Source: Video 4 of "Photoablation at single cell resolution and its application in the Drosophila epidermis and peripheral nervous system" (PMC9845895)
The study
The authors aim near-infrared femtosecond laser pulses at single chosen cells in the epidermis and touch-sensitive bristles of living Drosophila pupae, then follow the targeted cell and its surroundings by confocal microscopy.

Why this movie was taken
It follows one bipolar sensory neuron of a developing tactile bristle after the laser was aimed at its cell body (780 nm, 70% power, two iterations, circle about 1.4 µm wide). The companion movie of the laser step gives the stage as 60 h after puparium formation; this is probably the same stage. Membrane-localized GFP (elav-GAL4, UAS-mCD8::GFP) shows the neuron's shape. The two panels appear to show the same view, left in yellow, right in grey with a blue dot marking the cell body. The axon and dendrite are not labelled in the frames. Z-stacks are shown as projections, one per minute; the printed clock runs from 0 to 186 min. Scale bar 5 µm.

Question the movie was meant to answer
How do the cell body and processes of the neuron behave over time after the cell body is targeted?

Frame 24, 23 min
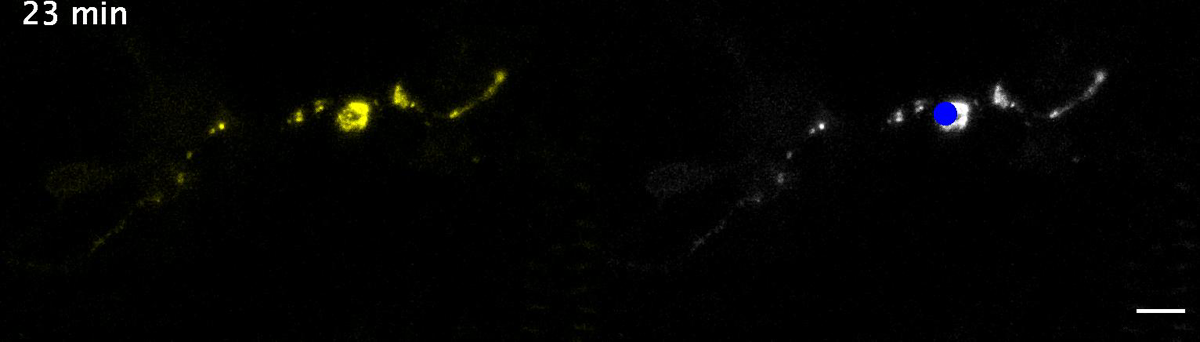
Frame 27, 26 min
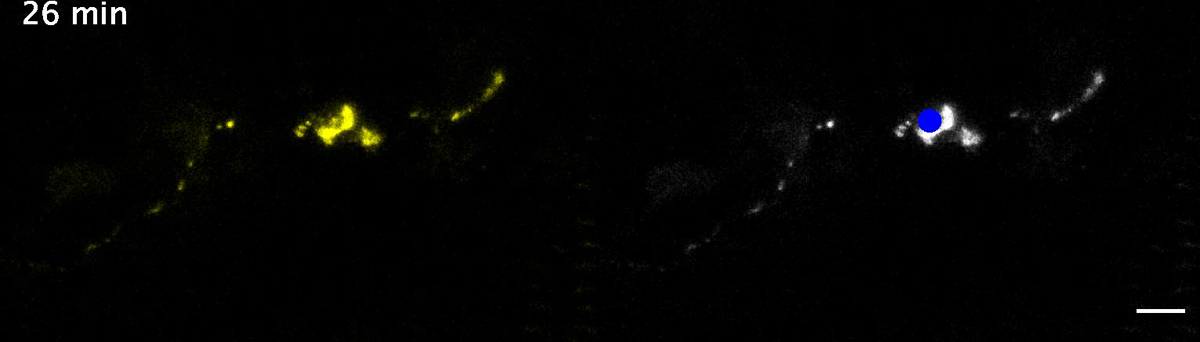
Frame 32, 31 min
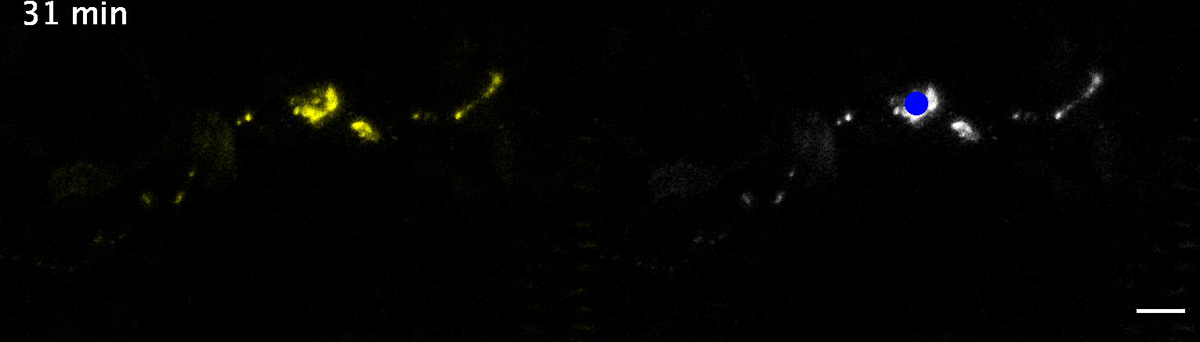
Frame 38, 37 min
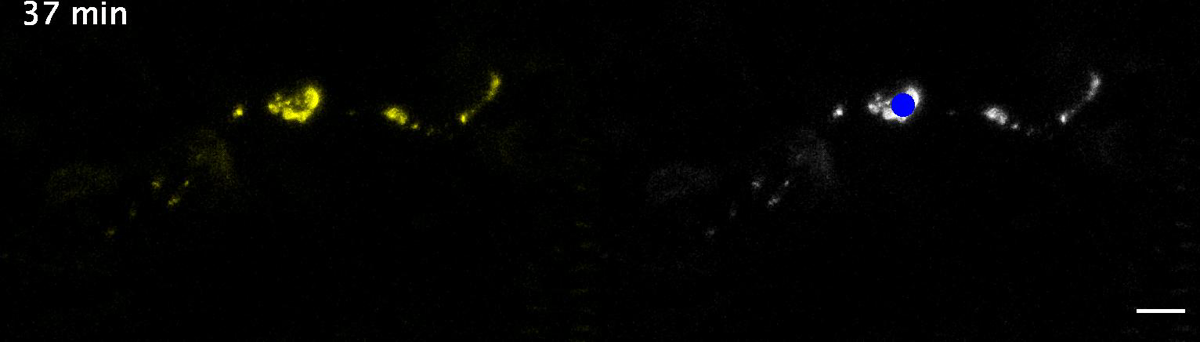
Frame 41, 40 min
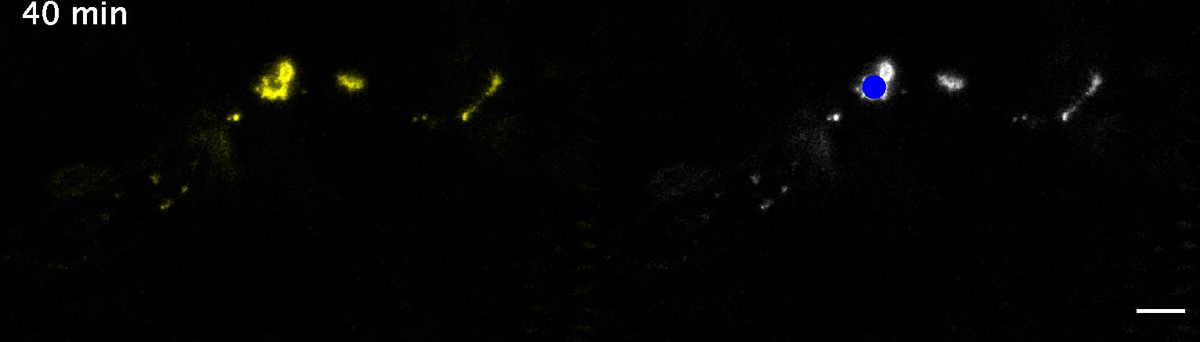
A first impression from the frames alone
Dead-cell pieces shuttle back and forth while the dendrite tip stays anchored. Seen: the fragment lies near the soma around 26, 44, 52 and 67-69 min and near the dendrite around 35-37, 47 and 57 min, including a jump of about 10 µm in one minute. The soma often makes a smaller step the same way, and the dendrite tip hardly moves. The three dendrite-side visits are about 10 min apart, though they are too few to prove a rhythm. Inference: sudden reversing jumps fit debris on an elastic tether, or debris pushed by reversing haemolymph or tissue movement, at least as well as crawling cells.

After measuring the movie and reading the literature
Dead neuron's pieces jump about, dendrite tip stays
In one laser-killed fly touch neuron, a lump of debris wandered to and fro over about 15 µm, the cell-body remnant moving the same way in 32 of 49 one-minute steps, while the dendrite tip stayed put; no rhythm was detected and what moved the pieces is untested.

The cause of the movement is unproven, and the most direct test for cells carrying the debris during the shuttle was negative: 26 steps, no leading faint patch. What follows concerns one neuron.

After a laser hits its cell body, a tactile-bristle neuron breaks up. From 26 to 75 min the larger fragment wanders over about 15 µm, with one step of 10 µm in a minute, while the dendrite tip stays within about 1.2 µm and axon debris is nearly still. Drift is excluded. Dendrite-side visits occur at 35, 47, 57 and 62 min, but only 2 of the 4 claimed near-soma visits hold, and the soma-fragment gap keeps growing. The soma steps the same way in 32 of 49 minutes and the opposite way in 14; in steps over 3 µm it does so in 6 of 7, and the correlation halves without them. No rhythm was detected (p=0.26), though the method was not tested on an artificial one.

A simple tether fits poorly: the fragment passes its earlier resting place, the gap reaches 29 µm, and the dendrite-stub punctum moved one pixel during the largest jump. Flow or tissue pushing remains open, since one stack per minute cannot resolve it. I still slightly favour unlabelled phagocytes (about 45%). Faint, shape-changing cells lie at both ends of the path, the soma remnant fades beside one, and in the fragment's single departure a faint patch leads it in 6 of 6 frames at 87-92 min, reversing at 93-94 min near the image edge. Identity, engulfment and carrying are inference.

No other movie opened (0 of 4) tests the behaviour: Video 3 has two frames, and Videos 6 and 8 follow other cell types every 5 min, showing a nucleus shrinking in place and a remnant moving mainly one way.

The paper already plots these tracks in Fig. 4C,D and reports the persistent dendrite tip; the passages read do not discuss reversals or clearing cells. Macrophages approaching or drawing in debris are known from fly embryos (PMC7262594), and pupal hemocytes eating wound debris from PMC6101747. What is left as new is a measurement of step size and co-movement in one dying cell. It is most likely ordinary debris clearance or passive movement, and deserves low interest unless hemocytes are labelled and imaging is faster.

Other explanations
Test needed but impossible here: imaging fast enough for heartbeat, and a flow tracer.
(a) Haemolymph or tissue pushing, about 30%. For: jump speed, lag-0 co-movement, no leading patch in 26 shuttle steps. Against: dendrite tip and axon debris barely move (weak, they may be anchored); 14 of 49 steps are opposite; no rhythm detected.
(b) Elastic tether, about 15%. For: lag-0 co-movement, larger steps toward the dendrite with slower returns, small puncta between soma and fragment at 35-36 and 56-58 min. Against: gap reaches 29 µm; the fragment goes beyond its 26-34 min resting place (about 38 µm) at 35, 47, 57 and 62 min; the stub punctum moved 1 px in the 10 µm jump. A tether itself was never resolved or cut.
(c) Drift, splicing or mistaken fragment identity, about 3%. Tip and axon are stationary; only one large fragment is present at 45 and 46 min, identity across that minute being assumed.
Remainder about 7%: mixed or other.
Scale caution: Fig. 4's bar gives about half the length that the movie bar gives for this neuron. Video 3's 72 px bar gives about 0.07 µm/px, matching the stated 20 px = 1.4 µm, so the movie bar is preferred; if it is wrong, all µm values halve.

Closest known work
Nearest opened, on this behaviour: PMC9845895 (source) plots the same tracks in Fig. 4C,D and states the attached dendrite tip. Left as new: only the measured step sizes and same-minute co-movement in this one cell.
PMC7262594 (opened, keyword passages): embryonic fly macrophages migrate to and envelop corpses, or draw debris in with filopods. Same: movement of dead material by phagocytes. Differs: embryo, labelled macrophages; no reversing neuron fragment in passages read.
PMC6101747 (opened, keyword passages): pupal hemocytes at laser wing wounds phagocytose necrotic debris. Differs: wing epithelium, labelled hemocytes.
PMC7612538 (opened, a check: no keyword match; abstract only): efferocytosis tracking in fly embryos.
PMC4553390 and PMC10227080 (not opened; abstracts): microglia clearing laser-stressed zebrafish neurons; glia clearing injured fly wing axon debris.

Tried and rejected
10 min rhythm: not detected (no synthetic control). Global drift: rejected. Faint cell leading the shuttle: not found in 26 steps. Faint-cell area against fragment position or change: no relation. Ring brightness near the fragment: uninformative because of halo. Soma misidentified at 24 min in a check, corrected in 13. After 94 min the exit track in a check jumps to the dendrite tip; discarded. Exit frames 93-94 run against the leading patch and are reported.
Not run: skew without the 10 µm step, synthetic-rhythm control, soma-to-faint-cell contact measurement. Not possible on this movie: hemocyte identity, flow, tether.

